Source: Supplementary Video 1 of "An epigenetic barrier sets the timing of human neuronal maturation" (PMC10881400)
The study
The authors make cortical neurons from human pluripotent stem cells, triggering neurogenesis at day 20 of differentiation so that the neurons are born at about the same time. They follow shape, electrical function and gene expression over weeks to months in culture, and ask what sets the pace of maturation.

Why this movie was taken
It is the day-40 example in the basic time course of calcium imaging; a companion movie shows day 70. The neurons (WA09/H9 line, no drug or gene perturbation) were infected at day 25 with a lentivirus carrying the calcium sensor GCaMP6m (brighter when calcium rises). Single field of view, widefield epifluorescence at 37 °C, 10× or 20× objective, no stimulus described. Intensity is shown in false colour, apparently from blue (low) to red/white (high). Recorded about every 200 ms, 800 frames; many frames in the file may be duplicates. The printed clock, apparently min:s, runs from 00:00 to 03:11. No scale bar.

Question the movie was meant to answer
What spontaneous calcium activity, if any, do individual neurons show at day 40, and how is the timing in different cells related?

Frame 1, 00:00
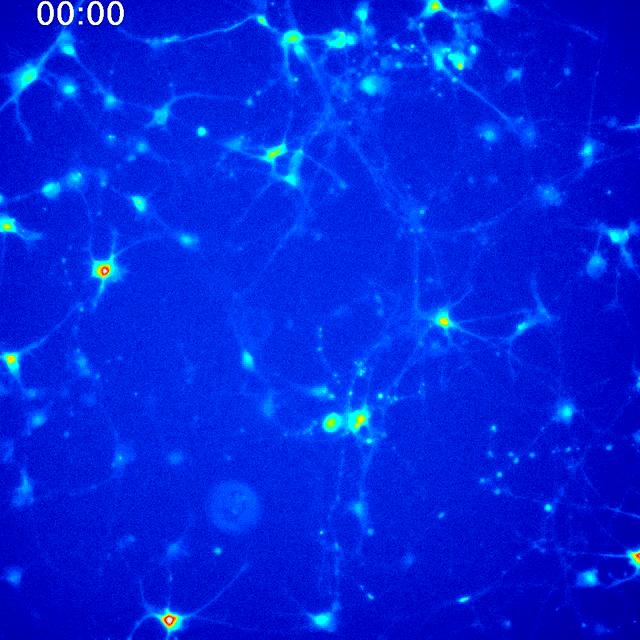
These are human cortical neurons about 20 days after synchronized neurogenesis, spread as a sparse network in which some cell bodies sit alone and others in small clusters. Several already extend a few long processes, some of which reach neighbouring cells, though a crossing neurite does not prove a working synapse. When such a neuron depolarizes, voltage-gated calcium channels open and calcium enters; release from internal stores can add to it. Pumps and exchangers then clear the calcium. GCaMP6m reports each rise as a brightening that fades over roughly a second or more, so 200 ms sampling should catch transients but not separate closely spaced action potentials. With no stimulus described, any activity should be spontaneous, arising from intrinsic excitability or from input by other neurons. Its timing across cells will show whether they act independently or together.

At this instant, a few multipolar neurons have very bright somata while most cells are dim. That could mean high calcium in those few, but lentiviral expression varies from cell to cell and thick somata hold more sensor, so one frame cannot separate activity from sensor level. The strings of bright beads are probably neurite varicosities or fragments of degenerating processes. Only changes against each cell's own baseline will reveal who is active.

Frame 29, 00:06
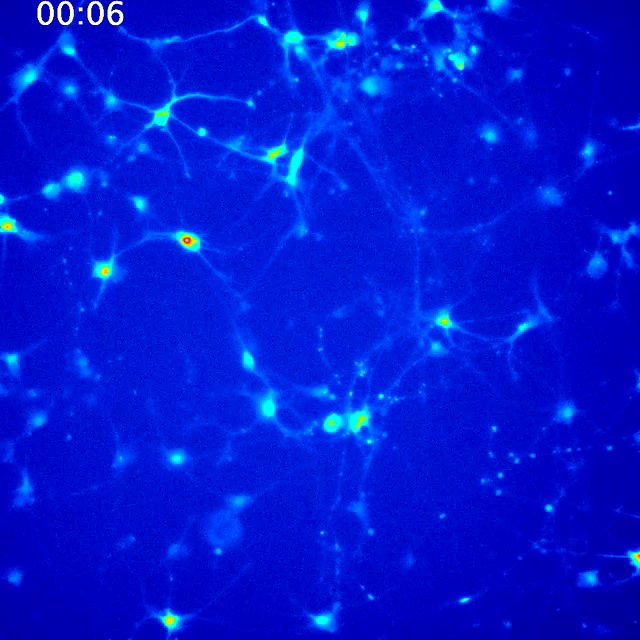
The neurons are spontaneously active, and most are on their own schedules. A spindle-shaped neuron switches on at about 1 s, starts to fall, steps up again near 5 s and is still high at 6 s. A multipolar neuron beside a branching neurite bundle peaks near 3 s and is falling by 6 s. Between 4 and 6 s several others rise, including a large multipolar cell whose long processes light up with its soma. Meanwhile the bottom multipolar cell and another of the brightest cells dim far more than inert cells do through bleaching, so their brightness was partly calcium, not just sensor level.

Calcium rising in soma and processes together fits depolarization opening voltage-gated channels across the cell. The second step in the spindle cell, arriving before the first has cleared, points to repeated firing, perhaps with store release or slow clearance adding to it.

One small group moves as a unit: a multipolar cell beside the adjacent central pair and two smaller neurons below it all brighten at about 5 s, within half a second of each other. One shared rise could be chance or local coupling; the staggered onsets elsewhere argue against a network-wide burst.

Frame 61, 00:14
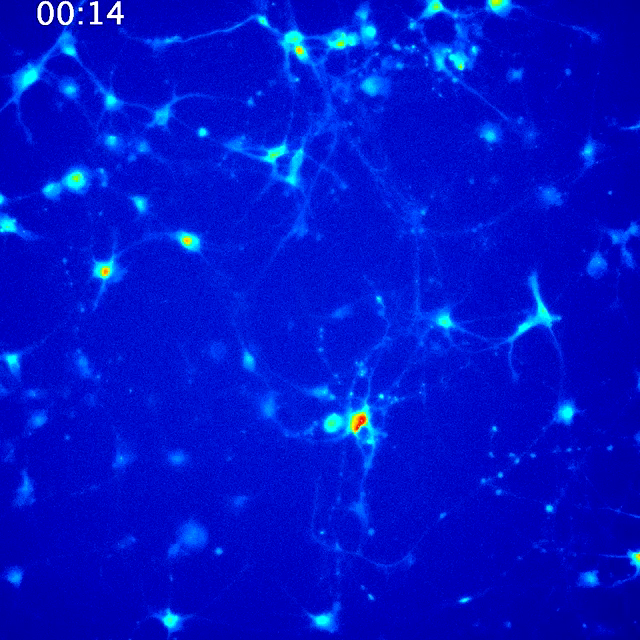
Individual neurons keep switching between active and quiet states, with no burst shared by the whole field. The large multipolar neuron stays elevated until about 10 s, then dims in soma and processes by 13 s, as expected when depolarization ends and pumps and exchangers clear calcium. The trio that rose together at 5 s, the multipolar cell beside the central pair and the two neurons below it, also fades together between about 11 and 14 s. Shared onset followed by shared offset makes common drive or coupling more likely for these three, though it is still a single episode.

The multipolar neuron by the neurite bundle rises again, peaks near 9 s and is low by 14 s, so that cell can be active repeatedly. A branched neuron to its right turns on by 13 s. Between 13 and 14 s, one of two adjacent central somata brightens sharply along with nearby neurites, a fast onset probably reflecting a spike burst. Its touching neighbour does not respond, so proximity alone does not make cells co-active.

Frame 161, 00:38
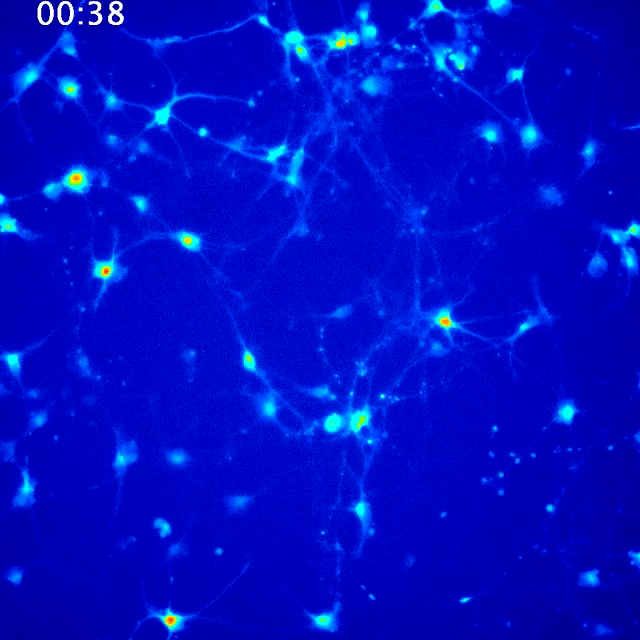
The network stays mostly asynchronous, but one small group now shows repeated, tight coordination. The trio, the multipolar cell by the central pair and the two neurons below it, rises together near 15, 23, 28 and 35 s, each time within about half a second, and dims between the first three. Together with the rise at 5 s, this is hard to put down to coincidence. In developing rodent cortex, synchrony in small groups often depends on gap junctions [PMC4877528]; here electrical coupling, synapses or a shared input would all fit. The spindle-shaped neuron above the central pair peaks near 18 s and again at 32–35 s, overlapping only some of these events.

Elsewhere on the left, the first spindle, here called the flank cell, is silent from the decay after 14 s until it fires at 35 s, just as the multipolar neighbour joined to it by a visible neurite begins a slower climb. That single overlap cannot establish coupling.

Other neurons hold calcium high for longer. The multipolar neuron by the neurite bundle climbs from 19 s, peaks around 24–27 s and comes down in steps through 38 s. The bright central soma stays high until about 29 s and then falls, while its touching neighbour only fades smoothly. The bottom multipolar cell, which had sunk to a steady low by 16 s, switches on abruptly near 30 s and stays up. Such plateaus probably reflect sustained firing or depolarization, possibly with slow clearance, rather than single spikes.

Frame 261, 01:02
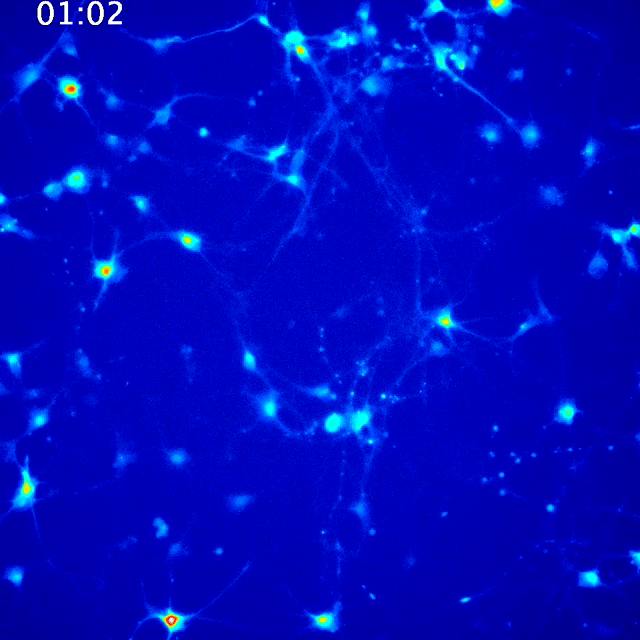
The neurons continue to fire on separate schedules, and no event recruits the whole field. The multipolar neuron by the neurite bundle surges at 41 s and again at 46 s, falls until 53 s, then partly rebounds before fading. A neuron near the lower left edge switches on at 47–49 s, dips at 53 s and from then on ripples on a raised baseline through 62 s, while the bottom multipolar cell climbs in steps to a peak near 59 s. Steps and ripples of this kind fit spike bursts that return before the previous calcium load has been cleared.

The flank cell and its neurite-linked multipolar neighbour come apart: the neighbour stays high while the flank cell is low from 42 to 54 s. The flank cell then flares at 58 s, rising within about 2 s and losing half its signal in about 4 s, and the spindle neuron further along its visible process brightens more weakly, with the neurites between them. This could be synaptic or shared drive, but a passing axon brightening over the spindle soma could contribute. The trio below the spindle, by contrast, dips and then rises together again near 56 s. Coupling therefore looks dependable within that one group and unreliable along the flank.

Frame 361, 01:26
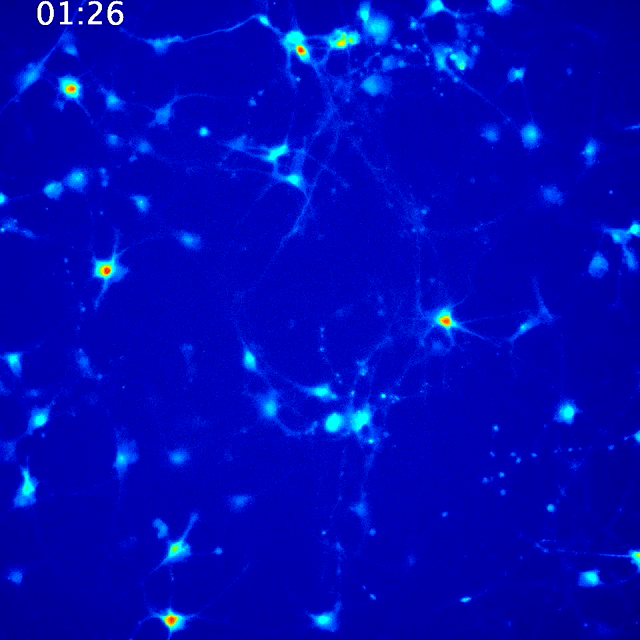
The neurons remain mostly independent, and a previously quiet cell now joins in. The neuron just above the bottom multipolar cell stays dim until about 75 s, lights up in soma and processes by 77 s, and holds that level to 86 s. It probably fires repeatedly, having crossed threshold through its own excitability or incoming drive. The bottom multipolar neuron, which had been falling since 60 s, turns up at about 78 s, a few seconds after the quiet cell starts, and peaks near 81 s. A thin process runs between them, so local input is possible, but one pairing could be chance.

Duration and pattern vary by cell. One small neuron to the left gives a weak rise at 71 s and a strong one that peaks at 77 s and is nearly over by 82 s. The lower-left neuron instead runs through a train of brief rises, mostly 3 to 4 s apart, on a slowly sinking baseline, so its apparent plateau is made of repeated events. The neuron by the neurite bundle surges at 67–73 s and again by 82–84 s.

The spindle neuron peaks at 78 s while the flank cell it accompanied at 58 s stays low, weakening the case for reliable coupling between them.

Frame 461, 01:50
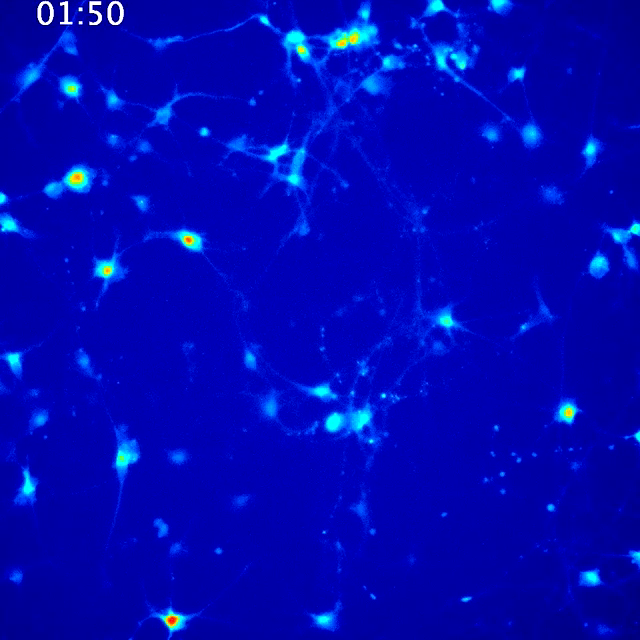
The neurons keep firing in separate, recurring episodes, and several pairings seen earlier come apart. The neuron just above the bottom multipolar cell fades from about 88 s and is dim by 100 s, while the bottom cell peaks near 89 s, stays high to about 104 s and only then begins to decline. Their overlapping rise near 78 s was therefore probably coincidence or a brief common input.

The flank cell that flared at 58 s does so again near 90 s, recovers to baseline by 102 s, then rises at 103–106 s along with its neurites. Its linked multipolar neighbour shows no matching surge and loses calcium between 93 and 98 s. Uneven intervals of roughly 32 and 14 s suggest irregular bursting, from intrinsic excitability or weak synaptic drive, rather than a regular pacemaker. A second elongated neuron, just above the central pair, begins to climb at about 91 s, soon after the flank cell, but peaks near 97 s and stays high to 104 s, while the first spindle makes only small rises. Close starts with very different durations fit separate bursts better than one shared event.

Other neurons join independently: one on the opposite side switches on at about 100 s, and by 110 s two more on the left have just become active, one lighting its long process.

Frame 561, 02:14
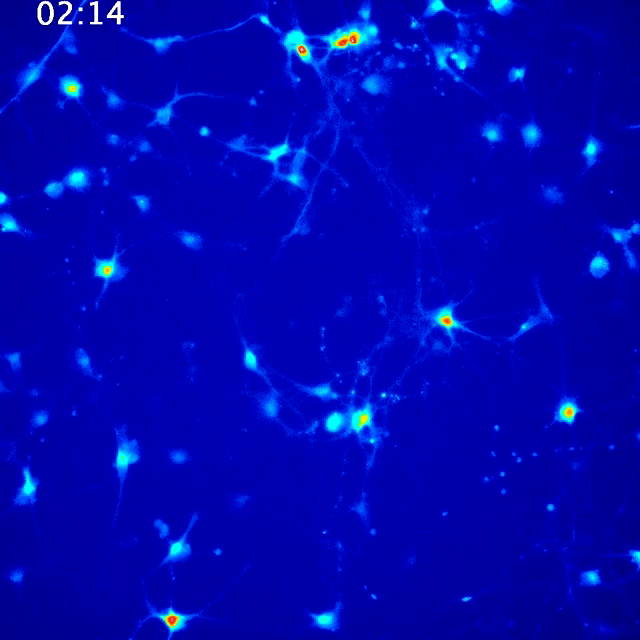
The neurons still show no field-wide burst, although a few separated cells happen to rise near the same times. The neuron just above the bottom multipolar cell lights up in soma and processes at 111–113 s, is dim by 122 s, then reactivates by 126 s and stays high. The spindle neuron along the flank cell's process rises at 111 s and 124 s, and a small neuron to the left at 113 s and 124 s. But the spindle also rises at 116 s without them, and both it and the small neuron have been active every few to ten seconds, so overlaps like these are expected by chance. Weak shared drive is possible but not needed.

The bottom multipolar cell follows a different course, sinking to a partial low near 115 s and recovering, and the flank cell falls through both rises apart from a small bump at 119 s.

The neuron by the neurite bundle fires in a saw-tooth, peaking near 119, 128 and 134 s and clearing most of its calcium after the first two, with its processes lit at the later peaks. Each return to a low level suggests separate bursts rather than a steady build-up. One central soma brightens again by about 130 s while its touching neighbour stays unresponsive, again arguing against spread by contact.

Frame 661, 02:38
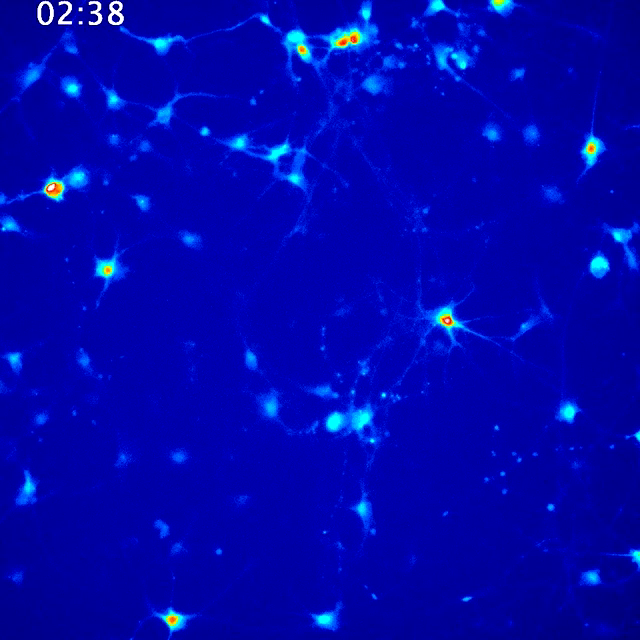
The neurons still fire in separate episodes, and a touching pair on the left fires in sequence rather than together. One soma rises at 143–145 s and has fallen back by about 152 s. Its dim neighbour, silent until now, starts up at 152–153 s and leaps at 157 s to become one of the brightest cells at 158 s, with a process lit along with the soma, probably from strong repeated spiking. An offset of this length is too slow for direct gap-junctional or fast synaptic spread, so separate triggers are more likely.

Near the opposite edge, a neuron switches on at 143–147 s, peaks around 150 s and is still well raised at 158 s. The neuron by the neurite bundle repeats its saw-tooth: low at 144 s, up at 145 s, low again at 151 s, then a larger climb to 158 s that fills its branches.

The cells that overlapped earlier separate: the neuron above the bottom multipolar cell is dim by about 144 s, while the spindle stays up until about then and falls afterwards. The former makes a brief smaller rise at 148–149 s, with at most a slight one in the spindle. The bottom cell is high until about 140 s and then steps down, so it too runs on its own course.

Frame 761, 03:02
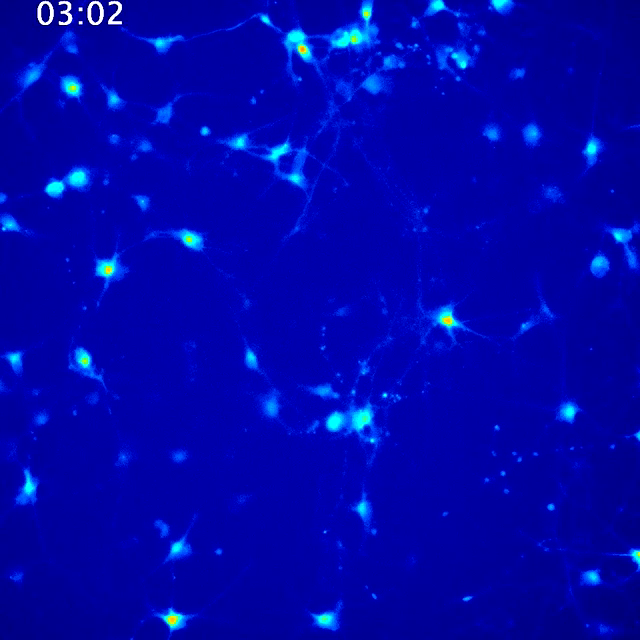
The neurons continue in separate bursts, although two cells on the left flank rise almost together. The flank cell, dim from 158 to 180 s, lights up in soma and long process at 181–182 s. A second flank neuron, which had built up in steps from 163 to 174 s and fallen back by 179 s, brightens strongly at 180 s, about a second earlier. Shared input would fit, but the earlier build-up had no counterpart in the flank cell. The spindle neuron along the flank cell's process makes only a small, short rise at this moment, so activity in that process does not strongly recruit it.

The neuron above the bottom multipolar cell rises at 161–162 s, peaks around 170–174 s and then partly fades. A small neuron to its left also brightens at 161–162 s but is back down by 170 s, compatible with a common trigger and cell-specific burst lengths, or with chance.

The touching left pair is active together near 162–165 s, so sequential firing is not a rule for these two cells. The neuron by the neurite bundle descends in steps until about 179 s, each step a smaller rise that clearance then outpaces, and rebounds from 180 s, presumably as renewed firing again exceeds clearance.

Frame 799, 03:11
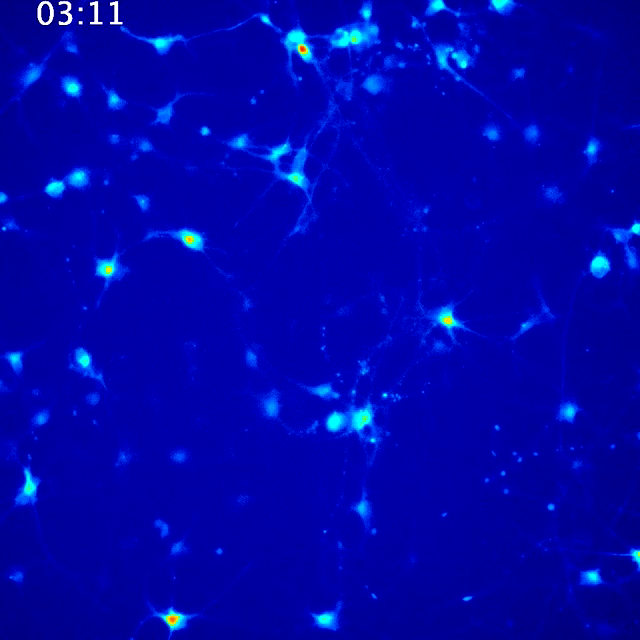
The neurons end the recording still firing in separate, recurring episodes, with no burst shared across the field. The flank cell's calcium falls within a few seconds of 182 s, stays low at 189 s, then surges in soma and processes by 191 s. This second burst within about 9 s, after a silence of about a minute, shows how irregular its intervals are. Its linked multipolar neighbour stays near the low end of its own range, the second flank neuron only declines, and the spindle along its lit process dims. The joint flank rise at 181 s therefore does not repeat, which favours occasional shared input or chance over dependable coupling.

Between 186 and 189 s, three separated neurons brighten: the large multipolar cell at upper left with its processes, one at upper right along a long neurite, and briefly the one just above the central pair. The large cell has been rising every few seconds for much of the movie, so this overlap needs no common drive.

Over the whole movie, many of these day-40 neurons are spontaneously active, yet coordination stays local: the trio beside and below the central pair rose in step repeatedly, while most other pairings did not hold. Calcium imaging alone cannot say whether functional synapses are few, weak or simply not driving synchrony.

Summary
Each neuron converts spontaneous depolarization into calcium entry, probably through voltage-gated channels, and pumps and exchangers then clear it. GCaMP6m reports that cycle as brightening and fading of the soma and often its processes. By 00:06 several neurons were already switching on at staggered times. One trio, a multipolar cell beside the central pair and two neurons below it, rose together near 00:05, 00:15, 00:23, 00:28, 00:35 and 00:56. The flank cell burst irregularly, near 00:35, 00:58, 01:29, 01:44, 03:01 and 03:10, mostly without its neurite-linked neighbour. The bottom multipolar cell faded to a low by 00:16, switched on near 00:30 and stayed raised afterwards. The neuron above it, quiet at first, became active at 01:15 and again near 01:51, 02:04 and 02:41. The neuron by the neurite bundle and the lower-left neuron fired in saw-tooth trains. A flank event rose within about 2 s and lost half its signal in about 4 s, and other raised states lasted tens of seconds, so many probably reflect repeated firing, with slow clearance a possible contributor. No burst recruited the whole field.

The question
Many individual neurons show spontaneous, recurring calcium rises at day 40: about three quarters of the bright spots followed (63 of 83, mostly somata) had at least one clear onset. Their timing is mostly asynchronous. At most 24% of active spots started within any 1.4 s, the level expected when each trace is shifted randomly in time. Coordination exceeds chance in a minority of pairs, most clearly in the trio. In the companion day-70 movie the same measure finds repeated bursts, about every 6–7 s, with roughly 55–90% of active spots starting together, so the absence of network bursts here is not a failure to detect them. The movie answers the question clearly for this field and period. It cannot show whether synapses work, and one field per age does not establish a developmental rule. The false-colour display gives the order of brightness but not true fluorescence ratios.

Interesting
1. The trio rose within about half a second in six events over the first minute while neighbouring cells did not follow, so a small circuit may already be coupled (moderately sure that it is synchronous, unsure why). In developing rodent cortex, early synchrony in small groups often depends on gap junctions [PMC4877528]. Paired recordings, dye transfer, and synaptic and gap-junction blockers would separate the causes.

2. Touching somata often fail to share activity: in the left pair one cell fired repeatedly for 150 s before the other started, and one central soma burst while its neighbour only faded smoothly. Strong electrical coupling in these pairs seems unlikely (moderately sure for the left pair; the central neighbour never responded, so it may be an unhealthy cell or one with a poor sensor response). Paired recordings would test this.

3. Beads at lower right stay in place and fade smoothly while nearby neurons fluctuate. They may be remnants of degenerated neurites rather than active varicosities (low to moderate confidence). Membrane labelling, axonal and synaptic staining, and a depolarizing potassium challenge would distinguish these.

